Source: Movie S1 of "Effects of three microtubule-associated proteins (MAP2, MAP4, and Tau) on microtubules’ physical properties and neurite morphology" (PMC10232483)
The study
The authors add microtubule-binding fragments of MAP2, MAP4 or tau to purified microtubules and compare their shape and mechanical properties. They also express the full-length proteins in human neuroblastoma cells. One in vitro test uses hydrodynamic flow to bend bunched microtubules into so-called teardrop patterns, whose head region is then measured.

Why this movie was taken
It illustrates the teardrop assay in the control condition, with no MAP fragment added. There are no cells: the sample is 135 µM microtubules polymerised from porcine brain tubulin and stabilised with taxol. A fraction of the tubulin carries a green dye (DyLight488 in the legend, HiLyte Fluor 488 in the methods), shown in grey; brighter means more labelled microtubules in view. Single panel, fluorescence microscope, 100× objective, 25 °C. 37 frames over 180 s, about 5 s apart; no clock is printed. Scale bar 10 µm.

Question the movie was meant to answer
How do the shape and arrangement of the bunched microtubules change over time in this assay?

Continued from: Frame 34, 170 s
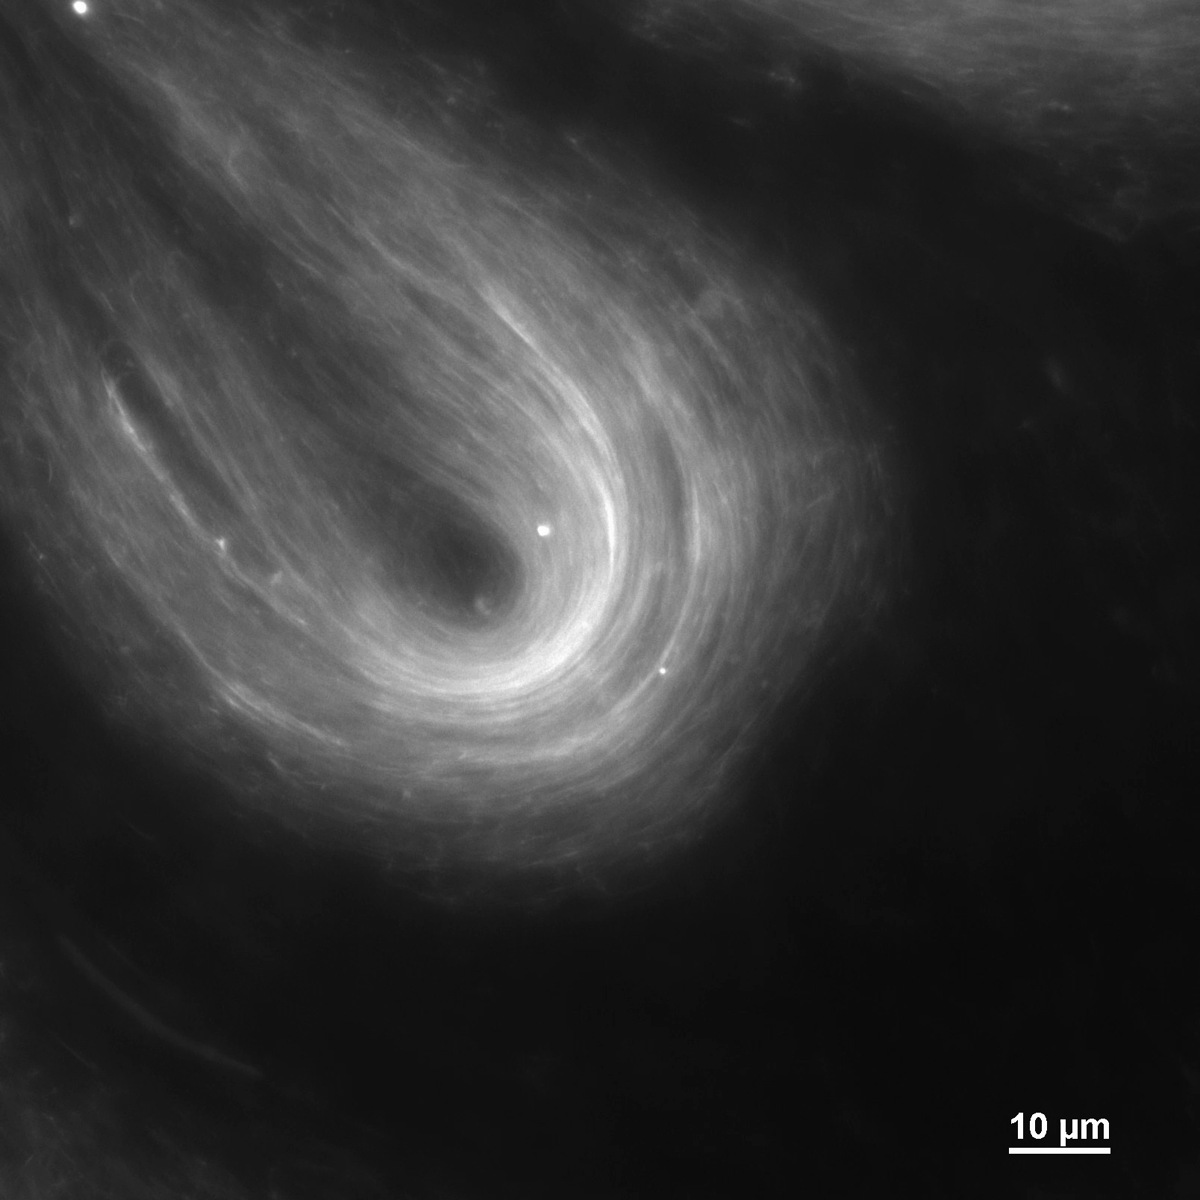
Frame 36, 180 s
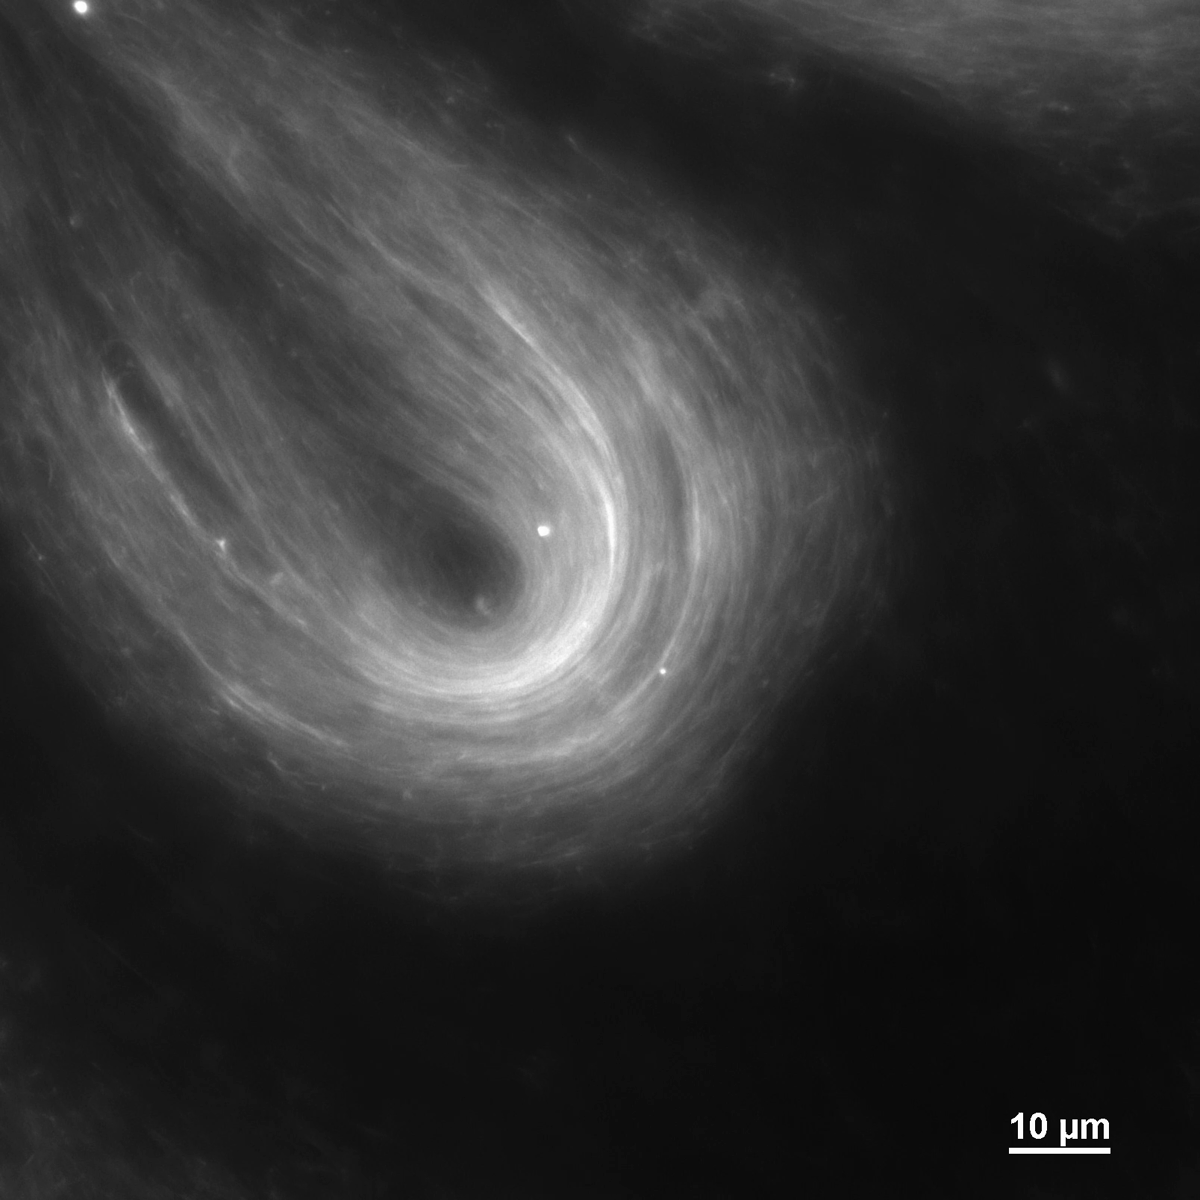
The fold has settled: its packed microtubules hold their bend, and this time no added layer can be distinguished at the sheath's edge. The strand outside the near flank is gone by 175 s without visibly joining the sheath. Residual flow probably carried it away, though it may have drifted out of focus. Little loose material remains in view to be captured, and the few strands crossing the edge on the far-flank side still have not aligned.

The core, crinkled loop and embedded aggregates stay fixed. Over the whole movie captured layers widened the fold by about 30 µm, from about 40 to 70 µm, with some contribution from settling into focus possible. The spots on either side of the core closed from about 20 to 17 µm by 67 s and have stayed there since, so the slight tightening is kept. Crowding and friction, perhaps with attachment to the surroundings, therefore seem enough to hold bent microtubules for minutes without MAPs. Because flow probably never stopped completely, the movie cannot show whether they would spring open once freed from drag; similar MAP-free teardrops kept their shape for more than a day, well after flow had stopped (PMC4379470).

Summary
Taxol-stabilised microtubules are stiff and resist bending, but at high concentration they pack side by side, and flow can fold the bunch (PMC4379470). At 0 s this bunch is already a teardrop, with microtubules turning around a core about 10 µm wide. By 10 s the packed head has shifted about 4 µm tailward, at first almost as one body and then with a sideways squeeze of about 2 µm; it then nearly stops. Looser microtubules keep moving. Between 41 and 57 s a pulse of them feeds both this fold and a neighbouring bunch, and here they join the outside as a sheath, which flow probably compacts by 67 s. Further layers, dimmer and less orderly, gather through 118 s; growth then slows, and no new layer is distinguishable by 180 s. The fold's breadth grows by about 30 µm, from about 40 to 70 µm, though some added material may have settled into focus. The core and embedded aggregates barely move after 67 s, so the inner bend shows no recoil, probably because crowding and friction lock neighbouring microtubules together.

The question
The movie answers the question partly. It shows clearly that the bunched microtubules keep their fold. The inner turn tightens slightly, as spots on either side of the core close from about 20 µm apart at 0 s to 18 µm at 10 s and 17 µm at 67 s; this narrowing then stays to within about 0.2 µm until 180 s. Arrangement changes mainly outside, where aligned layers accumulate (36 to 67 s), followed by a looser sheath with some crossing strands (118 and 180 s), thickest on the far-flank side. The teardrop thus becomes broader and blunter. How the fold first formed is not shown, because it exists at 0 s. Nor does the movie separate stable packing from support by residual flow or attachment, or real addition from refocusing. Similar MAP-free teardrops lasted more than a day, beyond the end of flow (PMC4379470), which favours packing or attachment over drag. As one control sample, it cannot show what MAPs change.

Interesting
First, the packed bunch gives slightly while loading is heavy, then stays put while aggregates and loose strands still move outside it, as if it had a yield stress. I am fairly sure of the contrast, less of the cause. The innermost radius, near 5 µm, is in the range where single microtubules begin to soften (PMC6053307), so softening could also help the bend persist. Stopping flow completely, or applying graded flow while tracking embedded beads, would separate locking from drag and attachment.

Second, the slender loop beside one flank keeps a crinkled outer strand from 10 to 180 s, while the gap between its sides narrows from about 7 to 5.5 µm by 67 s and then holds. It may be a bundle buckled by end-on compression, then squeezed and held by the layers packed around it. The narrowing and persistence are clear; the mechanism is a guess. Sparse labelling with confocal imaging during controlled compression could test it.

Third, a tiny curled object, about 2 µm across, sits at the core's margin at 118 and 180 s. It could be a sharply bent or damaged microtubule, or simply an aggregate; my confidence is low. Electron microscopy of fixed folds could identify it and show whether lattices break where bending is tightest.

